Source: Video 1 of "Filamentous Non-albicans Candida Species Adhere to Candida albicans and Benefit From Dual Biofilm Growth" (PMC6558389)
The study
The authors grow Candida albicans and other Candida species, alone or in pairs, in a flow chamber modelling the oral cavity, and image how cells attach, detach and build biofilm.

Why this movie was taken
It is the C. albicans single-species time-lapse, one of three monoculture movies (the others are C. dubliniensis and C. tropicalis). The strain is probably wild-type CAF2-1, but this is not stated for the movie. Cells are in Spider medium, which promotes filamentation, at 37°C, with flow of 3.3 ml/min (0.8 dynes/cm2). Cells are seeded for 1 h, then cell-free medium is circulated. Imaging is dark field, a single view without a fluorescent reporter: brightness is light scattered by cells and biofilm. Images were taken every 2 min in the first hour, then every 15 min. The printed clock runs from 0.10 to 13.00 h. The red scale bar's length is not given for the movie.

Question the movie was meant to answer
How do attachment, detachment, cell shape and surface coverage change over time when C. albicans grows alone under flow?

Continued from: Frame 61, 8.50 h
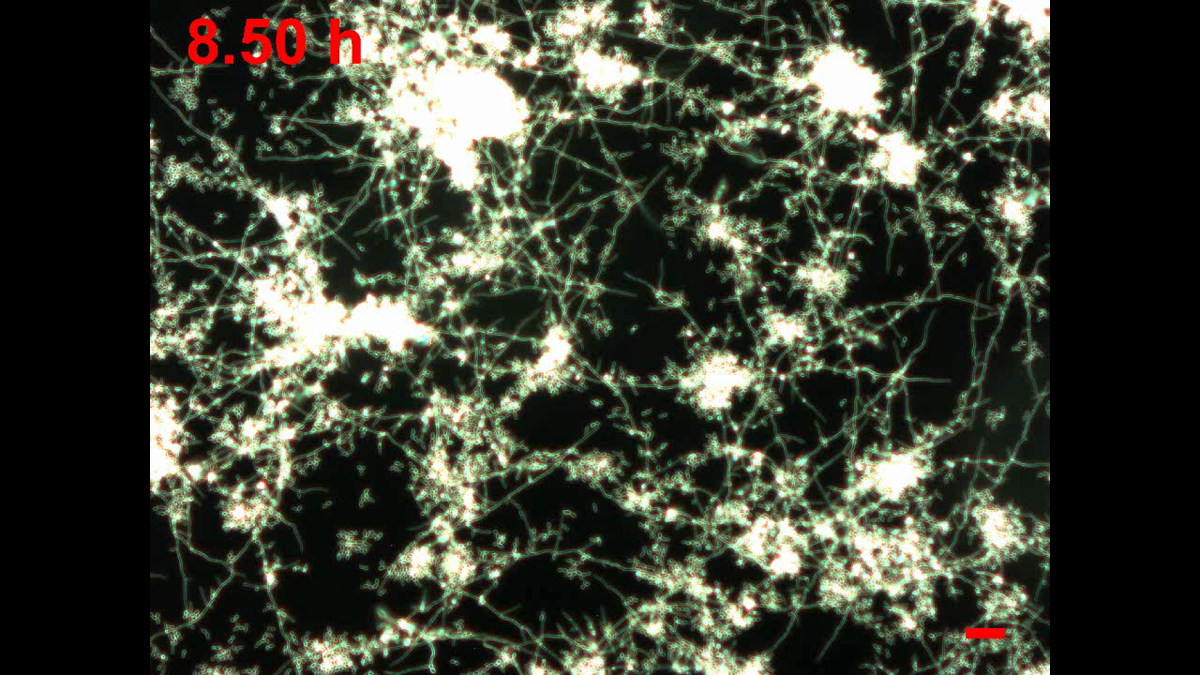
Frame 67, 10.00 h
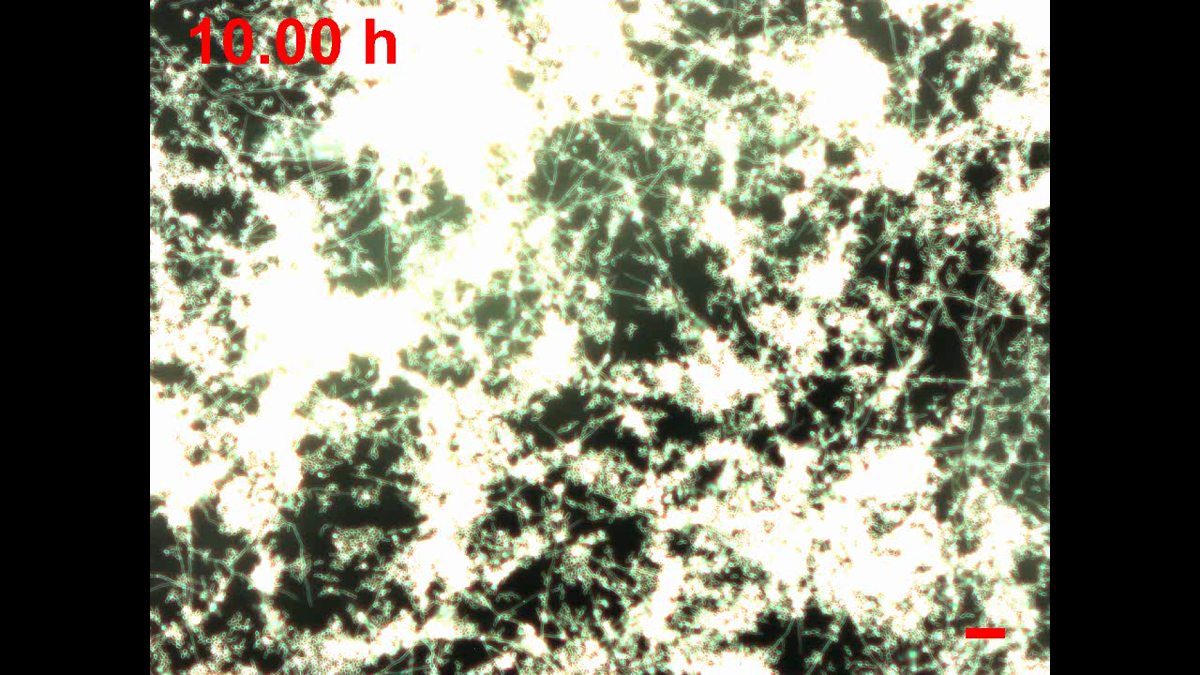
*C. albicans* is closing its mesh into a nearly continuous biofilm, mainly by packing short cells between hyphae. Clusters on neighbouring filaments widen until they touch, and the largest colony fuses first with its neighbour by about 9.50 h, then with masses below it by 10.00 h. Spread is fastest after 9.50 h, as expected when many cells bud at once; at 37°C, 1.5 h probably allows about one doubling. Glare from thick regions exaggerates coverage: bare floor near the largest colonies brightens several times more than floor far from them, so the true gain is smaller.

Growth is not the only source. A second pulse of small groups, roughly two dozen, reaches the gaps by 8.75 h and stays, and the neighbour enlarged abruptly by 9.00 h, too fast for budding alone, so a clump was probably caught or biofilm folded onto it. Blurred material beside the big colony at 10.00 h probably rises out of focus into the flow.

Gaps with fewer filaments fill slowest. One isolated patch of short cells persists and grows outward, but so far it covers only part of its gap, so budding along the hyphal scaffold still adds most of the new cover. No wholesale detachment is visible.

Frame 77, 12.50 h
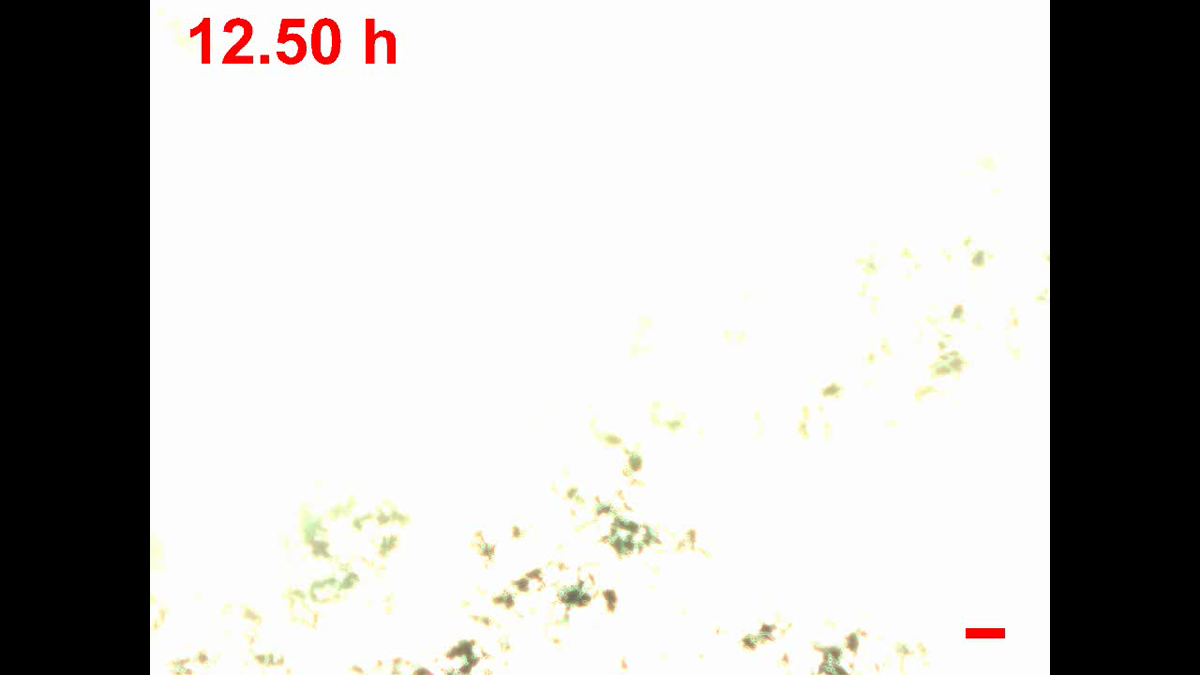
*C. albicans* has built a biofilm over nearly the whole surface, and the field still below saturation falls from about 77% at 10.00 h to 6% at 12.50 h. The small gaps that remain lie mostly far from the largest colony, where short cells visibly multiply along hyphae and at gap edges. Around the big colony, gaps fade earlier under a haze with hyphae still visible through it. That is mostly light scattered from nearby or overlying biofilm, so it suggests thickening there and overstates coverage. The same haze reaches the far gaps later: their floors pale steadily through the interval, so budding and glare act together everywhere, in different proportions.

The isolated patch of short cells spread across much of its gap by 12.00 h. It began as an elongated cell or pair that settled near 4.25 h, after seeding, so captured cells can found productive colonies.

Closure was fast to 11.75 h, then paused: at 12.00 h the unsaturated area was slightly larger, about 19% against 17%, with many gap edges a little wider. Modest shedding or a change in light or focus could explain this. Closure then resumed and no gap lastingly reopened, so gain still exceeds visible loss. In other biofilms, thick layers also gain glucan–mannan matrix and lose oxygen at depth; neither can be seen here.

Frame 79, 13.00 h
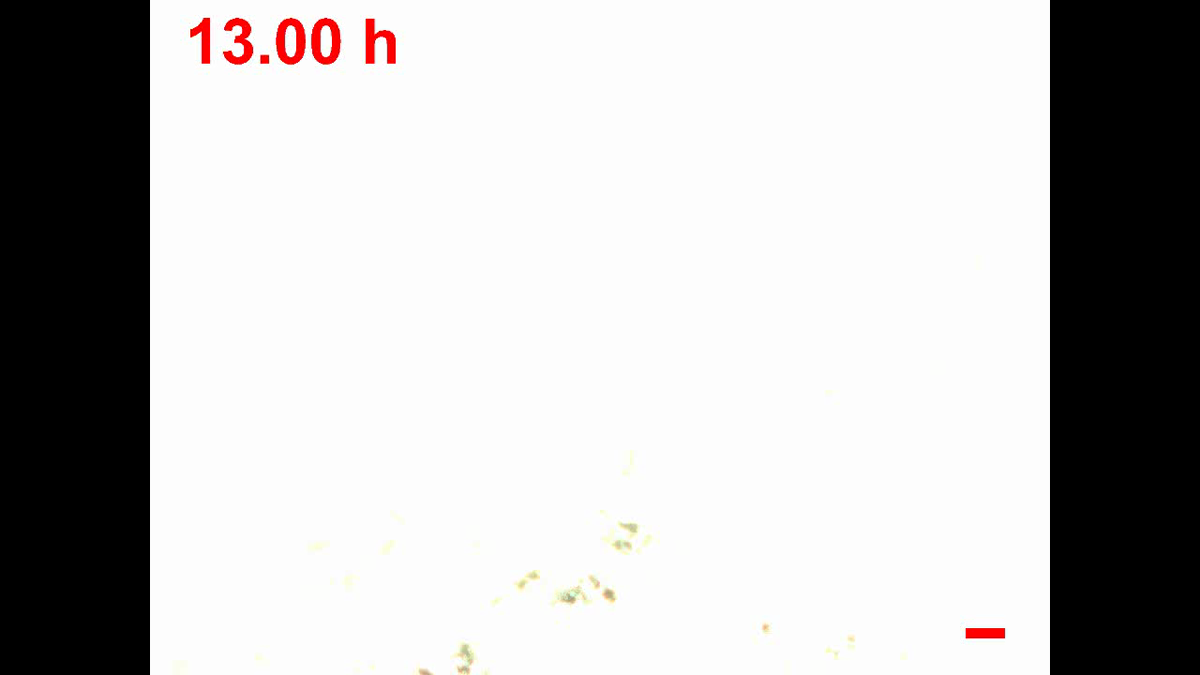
*C. albicans* has all but sealed the surface: the field below saturation falls from about 6% at 12.50 h to 3% at 12.75 h and under 1% at 13.00 h, and no gap has visibly reopened. The few that remain are mostly those farthest from the largest colony. Half an hour is probably less than one budding cycle here, so new cells alone are unlikely to explain so much closure. Many gaps faded with their outlines intact, which points to extra light scattered by biofilm thickening around or above them. The last, darkest gaps also narrowed from their edges and broke up, consistent with short cells still budding inward, while their floors paled too.

Over the movie so far, firm early attachment, hyphal spread and then budding along hyphae, with recapture of shed cells in pulses, outpaced visible detachment. With scattering saturated, shedding from the upper layers or slowing growth at depth could now go unseen.

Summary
*Candida albicans* builds this biofilm by anchoring yeast, extending hyphae into a scaffold, then packing the scaffold with short cells. From 0.10 to 0.43 h, cells landing from the flow roughly tripled the attached population, and nearly all held. A first cell seemed to arrive already germinating; germ tubes were growing on others by about 0.3 to 0.4 h and were widespread by 0.80 h, so filamentation began during seeding. Ras–cAMP–PKA signalling through Efg1 probably drove it, and adhesins such as Als3 may have reinforced hold. Between 2.00 and 4.50 h, steady tip growth made hyphae about three times longer and joined persistent founders into an open mesh. From about 4.5 to 5.0 h, and strongly by 7.00 h, founder bodies and older hyphae also made short cells, probably lateral yeast. These multiplied, fusing colonies by 10.00 h, while shed cells, arriving in pulses, settled in bare gaps. About 6% of the field was below saturation at 12.50 h and under 1% at 13.00 h, although scattered light exaggerates late coverage. The field is saturated from about 14 h to the end at 24 h, so later events cannot be read. The molecular steps come from other work.

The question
This movie answers the question partly. It shows attachment well: 0.10 to 0.80 h records many arrivals and few losses. Shape is also clear: yeast become germ tubes (0.43, 0.80 h), then long hyphae (4.50 h), then hyphae crowded with short cells (7.00, 8.50 h). Coverage rises from scattered cells to a mesh, then to near-complete closure (10.00 to 13.00 h), but saturation makes late values upper limits. Detachment is seen only in single events. One cell left within two minutes of landing (0.17 to 0.20 h), a small group apparently let go between 1.75 and 2.00 h and lodged beside another cell, part of a clump passed to its neighbour by 2.75 h, and a large clump vanished by 6.50 h. The pulses of new cells, about fifty by 8.00 h, imply much more shedding here or upstream. Slight widening of gaps at 12.00 h and 13.50 h did not last. Gain exceeded visible loss; the true detachment rate cannot be measured. In the companion movies, *C. dubliniensis* closes over a similar time, whereas *C. tropicalis* remains largely open at 10.75 h despite dense early attachment, so early attachment alone does not decide coverage.

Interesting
First, short cells emerge behind the tips while hyphae keep extending in filament-promoting medium. Older compartments may re-enter the cell cycle, or local farnesol may weaken hyphal signalling; in other work farnesol induces lateral yeast (PMC8139900). I am confident of the pattern, but not the cause. Test with septum and nuclear markers, a repressible *PES1* strain, and different flow rates or added farnesol.

Second, cells that settle after seeding behave differently from founders. A founder that landed round at 0.13 h began to elongate about 15 minutes later, but the cells that arrived at 8.00 h show no clear germ tubes after half an hour, and one that settled near 4.25 h founded a patch of short cells while nearby founders still extended hyphae. Dispersed cells may carry a yeast programme, or spent medium may suppress hyphae. Moderately sure. Reseed effluent cells in fresh and spent medium with an *HWP1* reporter, and log the flow to learn why they arrive in pulses.

Third, early neighbours seem to give a head start. The site of the largest colony received a clump of about three cells by 0.17 h, which captured others in steps and was already the largest clump by about 0.65 h; the other large clumps at 0.80 h also mark the sites of the largest colonies at 8.50 h. Growth of many cells, or continued capture, could cause this. Tentative, from one field. Seed mixed fluorescent strains as singles or clumps and measure volume confocally.

